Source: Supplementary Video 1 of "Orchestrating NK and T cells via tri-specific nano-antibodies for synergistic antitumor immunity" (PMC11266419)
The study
The authors attach three monoclonal antibodies, against PDL1, 4-1BB and NKG2A, to an albumin/polyester nanoparticle. This "Tri-NAb" is designed to bind natural killer (NK) cells, CD8+ T cells and tumour cells, and they test what it does to these cells in culture and in mice.

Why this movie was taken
NK cells carry 4-1BB and NKG2A and can also express PDL1, so the particle might link one NK cell to another. Here NK cells (elsewhere in the paper, isolated from mouse spleen), with no tumour or T cells added, are treated with Tri-NAb (10 µg/mL of each antibody) and followed within a 6 h period on a confocal high-content imager. CFSE labels the NK cells green. Propidium iodide, added before imaging, marks dead cells; the legend calls it red. Magenta is seen in the frames and is probably this dye, but no label confirms it. Single panel, 14 frames, 174 by 174 pixels; no printed clock or scale bar, frame interval not given.

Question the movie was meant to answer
How do NK cells behave towards one another in the presence of Tri-NAb, and do they stay alive or die?

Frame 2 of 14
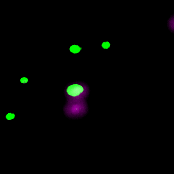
These are NK cells, lymphocytes that kill by pressing a synapse onto a target and releasing perforin and granzymes when activating signals outweigh inhibitory ones. 4-1BB is a costimulatory receptor, while NKG2A, paired with CD94, restrains killing when it binds Qa-1 in mice (PMC6320069). Tri-NAb could therefore alter activation and, by binding receptors on two cells at once, tether NK cells together. With no tumour cells present, the test is whether neighbours merely cluster or also harm one another; daratumumab, which binds CD38 on NK cells, causes such fratricide in NK-92 cells (PMC8234557).

The NK cells are mostly dispersed: four compact, CFSE-loaded cells lie well apart. Three have no detectable propidium iodide, so their membranes are probably intact. The smallest already holds a faint dye spot at one side, from limited entry, stained DNA stuck to it or a dying fragment, although nothing touches it.

Two bodies are plainly dead or dying. A larger CFSE-positive cell carries strong dye, and below it lies a dye-positive body with almost no CFSE, probably a corpse that has leaked its labelled proteins. They were separate and already dye-positive just before drifting into overlap, so this meeting killed neither. Another dye-positive body sits at the field's edge. Deaths this early could reflect isolation stress, so they cannot yet be blamed on Tri-NAb.

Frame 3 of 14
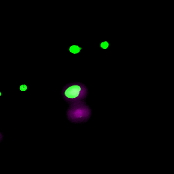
The NK cells are still not gathering: no compact cell makes a new contact, and none newly takes up propidium iodide. Two barely move. The smallest, which already carried a faint dye spot, shifts by about its own diameter and keeps that spot at nearly the same strength, so any membrane leak is small and not clearly advancing. The fourth has left its position; the CFSE-positive sliver now at the field's edge could be that cell or a newcomer. Because neighbours move by different amounts, this is not stage drift, but crawling and passive drifting of loosely attached cells look alike at this sampling. Tri-NAb can probably link only cells that first meet, and at this density meetings are few.

The larger CFSE-bright cell tilts and moves slightly away from the corpse below, thinning the dye signal between them, so they are not rigidly bound. Its own dye halo travels with it. That fits a permeabilised cell still retaining labelled protein, or less simply a living cell attached to a second corpse. Its bright CFSE alone does not prove that it is alive. A further dye-positive body is just entering at the field's edge.

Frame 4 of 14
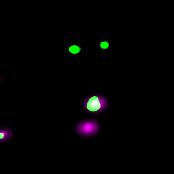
The dye-positive NK cells are coming apart rather than clustering. The large CFSE-bright cell and the corpse below it both shift by one to two cell widths, by different amounts, and a dye-free gap opens between them, so any link Tri-NAb made there was weak or absent. The two upper cells stay put with no detectable dye, so the movers are probably loosely attached dead cells drifting, not crawling.

The bright cell keeps its dye through this larger move, with the dye still peaking inside its CFSE outline. That favours a permeable cell with stained DNA that still holds labelled protein, though a tightly attached corpse remains possible. Both bodies brighten by a similar proportion, about 1.7-fold, as a shared change in focus or display would produce, so this is not a new death.

The compact cell with the faint dye spot has left its place; only a trace of dye without CFSE remains at the nearby edge, so its fate is open. The small CFSE-positive body farther along that edge is probably a different cell: dye was already present there while the compact cell was still in view. It therefore arrived dead or dying, and neither conversion nor killing is shown.

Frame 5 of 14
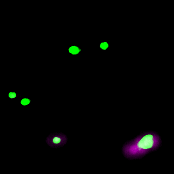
The dead NK cells are probably being carried by fluid rather than crawling. The large CFSE-bright cell, its companion corpse and the small dye-positive body all travel several cell widths in the same general direction, while the two upper cells hold their places and are probably stuck to the substrate. Identity across such a jump is inferred, but the large cell keeps its notched outline. Its dye and the small body's both dim by roughly a quarter, so the earlier brightening was probably focus or display, not advancing death.

The large cell and corpse have swung around each other and now overlap again. This makes the earlier reading of a weak or absent link less secure: a loose tether, perhaps Tri-NAb or sticky DNA from the corpse, could keep them together, but so could a shared current. As both already carried dye, their reunion is not a killing event.

The small body, now fully in view, has a compact CFSE core in a dim dye halo, probably a shrunken dying cell. Two compact CFSE-positive cells have also entered, about one diameter apart and not touching. Their sizes match the two that left earlier, and the smaller again carries a compact dye spot while the other has none, so the same cells have probably drifted back. If so, the spot preceded this close approach.

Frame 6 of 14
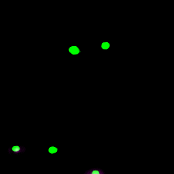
One compact NK cell is now losing its membrane barrier. The pair that drifted in together are probably the two cells now lower down, and the smaller, which already held a dye spot, carries about three times as much propidium iodide and a new faint halo, though still roughly a third of the small dying cell's earlier amount. Because the weak signal came first, this looks like slow worsening of a damaged cell, although focus could add to the rise. It touches no neighbour in any frame; its closest approach was about one cell diameter, to its dye-free partner. Nothing therefore shows fratricidal killing, though contact before entry or between frames is possible.

The loose cells are still drifting apart rather than clustering. The pair was swept the same general way, but the gap has widened from about one cell diameter to about four, so Tri-NAb was not holding them together. The partner remains dye-free. The large dye-positive cell and its corpse have left the field, so whether they were tethered can no longer be tested.

The small dying cell is probably the dye-haloed one now leaving the field. The two upper cells stay nearly in place without detectable dye, so they are probably intact and attached.

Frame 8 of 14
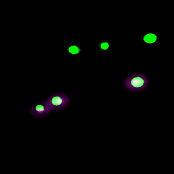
The flow keeps replacing the loose NK cells, and more of those arriving are already dead: three of the four newcomers carry probable propidium iodide. They entered with the dye, so their membranes failed out of view and their killers, if any, are unknown.

The most useful pair is a large dye-free cell and a dye-positive one, which probably came in together, separated by only a narrow gap. They then travelled the same way but drew apart to about three cell diameters. Tri-NAb therefore did not hold them, and the intact cell gained no detectable dye after passing so near a dying neighbour. Its drift also shows that weak attachment is not limited to dead cells.

The other two newcomers lie close, with merging dye halos. Their CFSE bodies remain separate, so this may be blurred dye light or shared leaked DNA rather than a synapse. The two attached cells stay dye-free and apart, so lasting exposure to Tri-NAb has not visibly killed them.

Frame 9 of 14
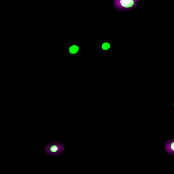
The loose NK cells have turned over again, and the replacements are mostly dead: all three loose bodies clearly in view carry probable propidium iodide, and only a dye-free CFSE sliver at the edge could be an intact arrival. None touches a neighbour, so no fratricidal contact is seen. The large dye-free drifter has gone. The dye-positive cell at the upper edge is about its size, but also matches the dead cell that travelled near it, so a new death cannot be claimed.

The two dying cells with merging halos are no longer together. One may survive as the small, shrunken CFSE core in a dim halo, now alone; if so, neither Tri-NAb nor leaked DNA held them firmly. Otherwise both left, and that test is lost.

The two attached cells remain dye-free, still apart and nearly in place. Dying lymphocytes may lose adhesion, so the drifting cells could over-represent the dead. That is not a rule: in the companion movie of CD8+ T cells with Tri-NAb, two dye-positive cells stay attached throughout. Either way, corpses arriving from outside the field should not be counted as a Tri-NAb death rate.

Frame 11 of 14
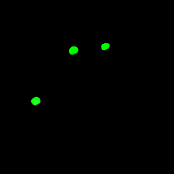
The field now holds no fully dye-loaded NK cell, but this is turnover, not recovery: all three dye-positive drifters have left, and another dead cell at the edge has come and gone. This strengthens the case that counting passing corpses would not measure killing by Tri-NAb.

The one loose newcomer is probably one of two CFSE-bright cells that had just appeared at the field's edges, both already faintly dye-positive. It carries weak propidium iodide at its centre, with a still fainter haze on either side, far below the signal of the dead cells before it. The equally CFSE-saturated attached cells show none, so this is not simply CFSE spilling into the dye channel. It could be limited dye entry through a damaged membrane, or stained DNA on the surface. In other target cells, sublytic perforin gives just such low, cytosolic propidium iodide uptake (PMC3171411), so perforin injury is possible, but this cell has touched no neighbour in view and brought its dye with it.

The two attached cells keep their separation and exclude the dye. The smaller changes from round to notched and slightly elongated, and the larger's outline is about a tenth smaller, perhaps from cortical activity in live cells or mere rolling in place. Neither reaches the other, so Tri-NAb has still had no visible contact to bridge.

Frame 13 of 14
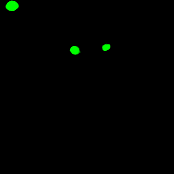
The NK cells now in view show almost no propidium iodide, and none has met another, so Tri-NAb has again had no visible contact to bridge. The loose cell drifted several cell widths, then left the field. On the way its surrounding haze faded and its weak central dye fell slightly but persisted. Advancing membrane failure should let dye build up on nuclear DNA, so progressive death looks less likely over this short track; a small stable leak, attached stained DNA or a change in focus fits better. Its later fate is unknown.

A newcomer, wider than the attached cells and with only a trace of dye at its margin, has appeared at the field's edge. It could be an activated, enlarged lymphocyte, a flattened cell or an unresolved doublet, since saturated CFSE hides any internal boundary.

The two attached cells keep their gap of a few cell diameters. Their outlines change slightly, and the larger has a small new bump, consistent with cortical activity but also with rolling. Their continued dye exclusion argues against Tri-NAb being rapidly toxic to isolated NK cells, though two cells are few.

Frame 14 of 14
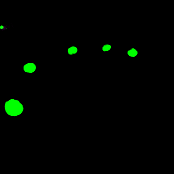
At the last frame the NK cells remain separate, and nearly all exclude propidium iodide. The wide newcomer has probably drifted in from the edge with its size and outline kept, making an unstable doublet less likely. Another dye-free cell now lies about two cell diameters from the smaller attached cell, closer than its attached neighbour has ever been, but they do not touch. A small CFSE-positive piece cut by the edge carries faint dye; it is debris or part of a cell that arrived already leaky.

A much larger dye-free body, about twice the attached cells' diameter, has also appeared. It could be a tight cluster, a spread or activated cell, or one swelling before lysis; saturated CFSE cannot separate these, so it is not proof of Tri-NAb linking.

The two attached cells stay dye-free, the larger now notched, and they are slightly farther apart than before. The movie shows no fratricide or clear bridging, but few close encounters and no untreated control make this weak evidence of safety.

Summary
NK cells kill by forming a synapse with a target and integrating activating and inhibitory signals. Tri-NAb, which binds 4-1BB, NKG2A and PDL1, could shift that balance and tether NK cells together, but only after they meet. Elapsed time is known only as frames within a 6 h period. At frame 2, NK cells were dispersed; three of four compact cells showed no propidium iodide (probable identity) and the fourth held a faint spot. A CFSE-retaining cell and a CFSE-poor corpse were already dye-positive before they overlapped; they separated by frame 4, overlapped again at frame 5 and were gone by frame 6. The faintly marked cell left, probably drifted back at frame 5, and carried about three times more dye at frame 6 without touching a neighbour in view. Through frames 5–9, loose cells drifted through, probably carried by fluid, and many arrived dying; at frame 8, three of four newcomers carried dye. By frame 11 the strongly dye-positive drifters had left, and frames 11–14 held mainly dye-free or faintly marked cells. This is turnover, not recovery. Two probably attached cells stayed apart, nearly in place and dye-free throughout; the larger's outline shrank by about a fifth, while the smaller's area hardly changed.

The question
The movie answers this partly. NK cells showed no stable clustering and no fratricide: no dye-free cell was seen to contact a neighbour and then take up dye. Survival was mixed. The two attached cells excluded dye in every frame, several loose cells were dye-positive on arrival, so their cause of death is unknown, and one compact cell probably worsened in view (frames 5–6). That cell had dye from the start and came no closer to a neighbour than about one diameter, so killing by that neighbour is not shown, though contact between frames could be missed. Neighbours at frames 5–6 and around frame 8 drew apart, which argues against firm tethering of those pairs, but the frame 8 halos and the large frame 14 body leave linkage unresolved. Dye exclusion also has a limit: perforin can deliver granzyme to target cells that still exclude propidium iodide (PMC3171411). With few encounters, uncertain identities and no untreated control, neither Tri-NAb's safety nor its bridging ability is established.

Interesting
First, the two attached cells survived while many drifters were dead. Adhesion may mark healthy NK cells, or dying cells may detach. The link is weak: dye-free cells drifted too, and in the companion CD8+ T-cell movie two of three stationary cells were dye-positive throughout. Tracking cells on ICAM-1 or a non-adhesive surface, with annexin V and an untreated control, would test which comes first.

Second, dye-positive cells differed in dye and CFSE. One corpse had almost no CFSE (frames 2–4), others stayed bright (frame 8), and a few CFSE-bright cells held only faint dye, rising in one (frames 2–6) but not in another (frames 11–12). These could be stages of death or different routes; low propidium iodide uptake follows sublytic perforin in other cells (PMC3171411), but attached debris or focus could mimic it. Confidence is moderate for the difference and low for the cause. Following single cells with a caspase-3/7 reporter and testing perforin-deficient cells would help.

Third, a dye-free body about twice the attached cells' diameter appeared at frame 14. It could be an activated cell, a cluster or a cell swelling before lysis; confidence in any one is low. Dye-free bodies about 1.5 times the width of a stationary cell also drift through the CD8+ T-cell movie, so an enlarged outline need not be specific to NK cells. Unsaturated z-stacks with nuclear and membrane dyes, with and without Tri-NAb, would separate them.

